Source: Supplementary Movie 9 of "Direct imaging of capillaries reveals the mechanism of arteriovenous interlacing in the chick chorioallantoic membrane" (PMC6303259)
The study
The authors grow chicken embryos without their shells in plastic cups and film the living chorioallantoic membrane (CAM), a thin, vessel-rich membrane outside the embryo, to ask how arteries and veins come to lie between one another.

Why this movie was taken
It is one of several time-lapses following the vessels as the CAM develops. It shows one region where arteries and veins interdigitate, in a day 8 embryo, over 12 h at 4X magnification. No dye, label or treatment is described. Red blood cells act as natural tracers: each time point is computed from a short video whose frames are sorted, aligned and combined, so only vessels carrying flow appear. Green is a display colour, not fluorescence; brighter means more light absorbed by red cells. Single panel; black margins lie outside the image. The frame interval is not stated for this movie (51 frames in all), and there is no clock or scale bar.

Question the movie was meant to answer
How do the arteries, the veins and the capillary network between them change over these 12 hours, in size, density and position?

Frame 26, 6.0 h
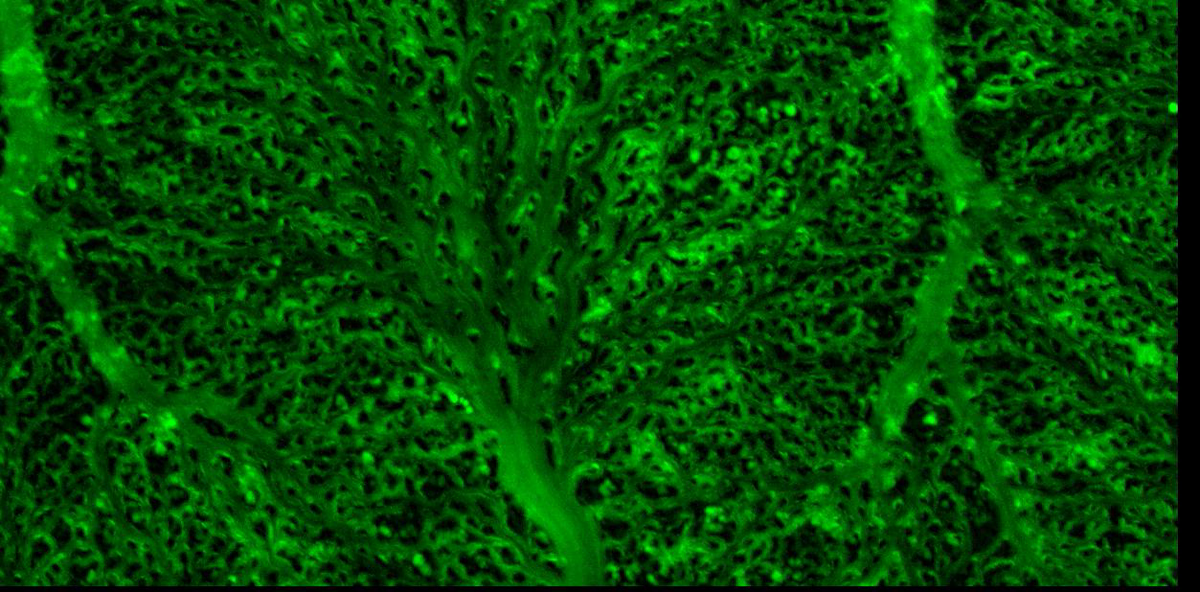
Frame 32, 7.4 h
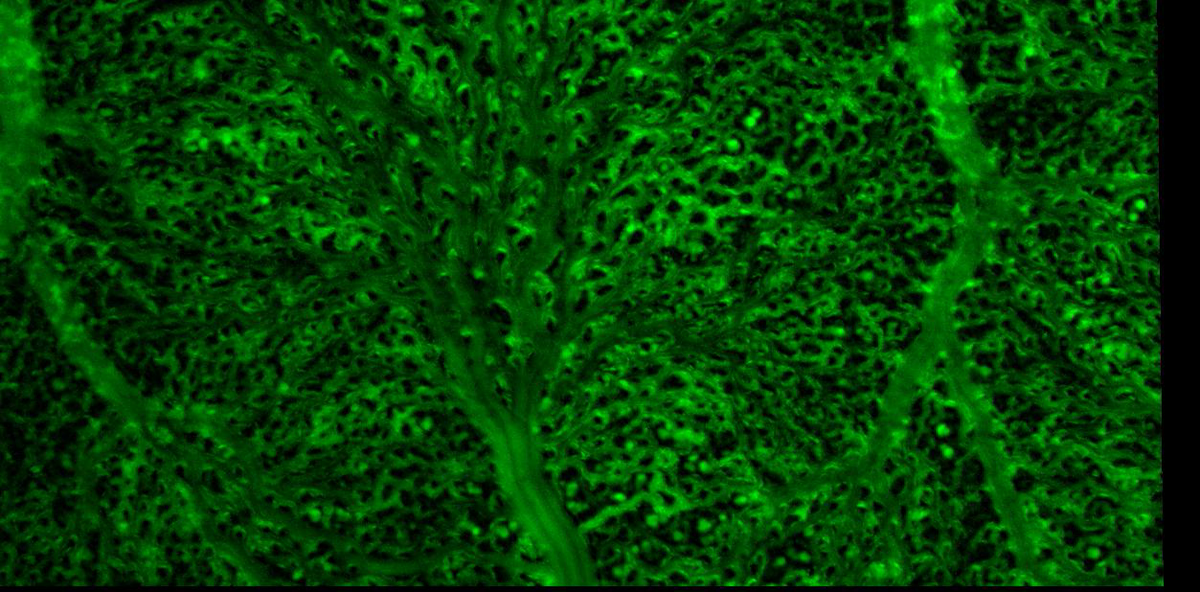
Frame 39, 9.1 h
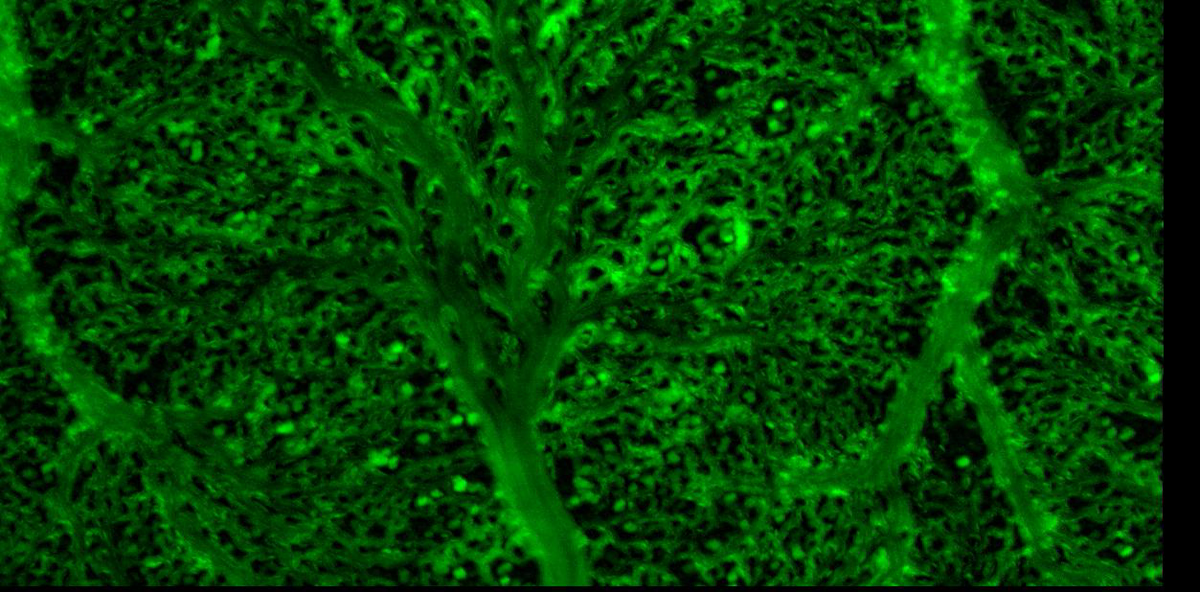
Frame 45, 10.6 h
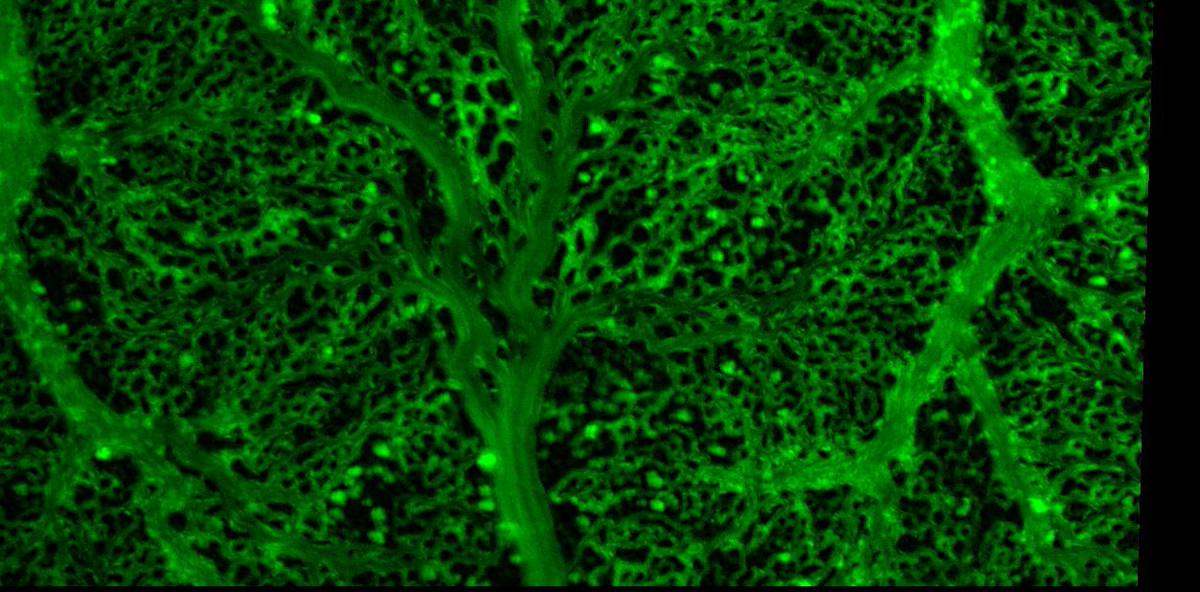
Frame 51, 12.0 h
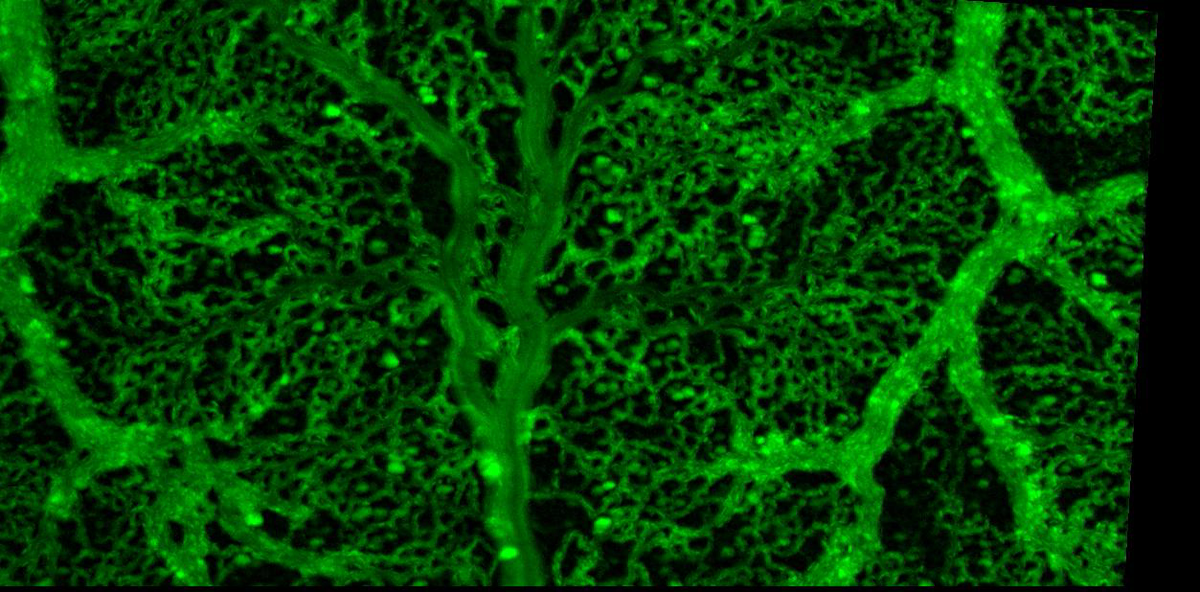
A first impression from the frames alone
Capillaries empty first in wedges enclosed by one tree, where little pressure difference should exist. Seen: the late red-cell-poor areas are not uniform sleeves around large vessels. The clearest lie in crotches bounded on both sides by branches of the same artery, with a smaller pocket between two arms of the same vein, while mesh between artery and vein stays filled. Established: capillary flow needs a pressure difference between inlet and outlet. Inference: once two branches consolidate around a patch of plexus, that patch is fed at nearly equal pressure on both sides and stagnates. Branching would then create its own capillary-poor zones and leave capillaries mainly where arteries face veins. This is more specific than the notes' description of emptying along enlarging vessels.

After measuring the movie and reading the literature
Capillaries in artery forks go dark
In one chick embryo membrane, capillaries surrounded by branches of the same artery come to show fewer red cells than capillaries facing a vein, more than two separate arterial borders would explain; stalled flow is a plausible cause but flow was not measured, and pockets between vein branches do not clearly follow the rule.

Two things go against the first reader. "First" is wrong for most pockets: 5 of 7 artery-pocket sites were already dim at frame 26. And the cause is untested: no red-cell speed can be measured from these processed images, and no label shows whether dark capillaries are empty or gone.

What is seen is narrower. In this one field, mesh surrounded by branches of one artery becomes poor in red cells. At frame 49, 11 of 19 large dark patches lie in same-tree enclosures, which cover 36% of the mesh; on the artery side it is 8 of 13. Eight patches lie elsewhere. At 20-40 pixels from an artery, enclosed mesh has brightness 0.66 against 1.09 on open flanks at frame 49, more than random shifts give from frame 43 on. Mesh enclosed by artery and vein together is less dark late, but not at frames 34-39, and regression gives opposite-tree enclosure some darkening too.

I then ran the missing rival. If each artery simply cleared a sleeve and two sleeves added, enclosed mesh should be 0.12-0.21 dark; it is 0.27-0.37 at all four frames tested, and enclosure still matters after flexible sleeves are fitted. It explains little variance, however (cross-validated R2 0.08-0.18).

A simple pressure model supports stalled flow on the artery side: its frame-39 map ranks frame-51 brightness at rho 0.31. It fails on the vein side and in the interior, and distance from the vein does almost as well. Vein pockets do open, but so does a patch beside a single venous trunk, and two tests of the vein rule disagree.

The lower fork darkens, refills and darkens again. I infer intermittent perfusion; focus or short sampling could contribute, since each image comes from about 15-20 s of video.

The effect is not established elsewhere: 1 of 3 movies shows a clear interval, in one distance band, and it shrinks under local normalisation.

All seven figures and the supplementary PDF were viewed. The paper shows dim, bypassed areas at flattened arterial tips, not same-artery forks. The nearest opened paper, on zebrafish brain, shows low and variable flow before redundant loops are pruned. What remains new is a small one: same-artery enclosure predicting late darkening in one chick field.

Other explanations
1. Simply being far from a vein: about 15%, only partly separable from the pressure account.
2. Overlapping arterial sleeves (oxygen or mechanical capillary-free zones): lowered to about 10%. For: dark areas lie near large arteries; periarterial capillary-free zones are described in retina (abstracts only). Against: open flanks show almost no sleeve and the additive prediction falls short at 4 of 4 frames. Vessel glow could hide a thin sleeve, so I used distances >=10 px.
3. Tissue swelling squeezing the plexus (source paper's mechanism): about 15%. For: Fig. 4c star, dimmer area with fewer, narrower capillaries; Fig. 5, exclusion zone at a growing arteriole. Against: the paper puts it at flat distal tips; several pockets here lie at a main bend or trunk. Surface relief was not imaged, so it is not excluded.
4. Processing or focus: about 10%. Background subtraction and level adjustment are stated, with blurred frames dropped and about 15-20 s sampled. A halo should darken open right-artery flanks, and they are not dark (1.04-1.15 at frame 51). Focus or sampling could still cause part of the flicker read as refilling.
5. Pruning or coalescence beside enlarging vessels: likely for the vein pockets, since one beside a single trunk empties equally.

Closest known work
Nearest opened: PMC3419171 (zebrafish midbrain). Same: loop-forming segments have low, variable, often bidirectional flow that drops before pruning. Differs: single segments, not plexus pockets classed by bounding artery or vein; flow was measured there, not here.
PMC6303259 (opened; source): low-flow zones set by arterial geometry in the same tissue; differs in place (flat distal tips) and proposed cause (flattening, swelling).
Abstracts or openings only: PMC4401640, PMC8220266, PMC13561423 (low shear, red-cell distribution and vessel regression), PMC10661946 (pruning of poorly perfused capillaries), PMC9250258 and PMC12061543 (retinal periarterial capillary-free zones).
Left as new: in one CAM field, late darkening tracks same-artery enclosure beyond an additive sleeve.

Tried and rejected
- A general rule for both trees: shift null negative for veins, regression positive; left unresolved, not claimed.
- Universal "first": 5 of 7 artery-pocket sites already dim at frame 26.
- Additive two-sleeve model: under-predicts at 4 of 4 frames.
- Distance to nearest artery alone: matched bins still differ.
- Distance to vein alone: not rejected.
- Halo: open right-artery flanks not dark.
- Repeat: not established in 3 movies.
- Movies 1, 2, 6, 7, 10-12 not opened.

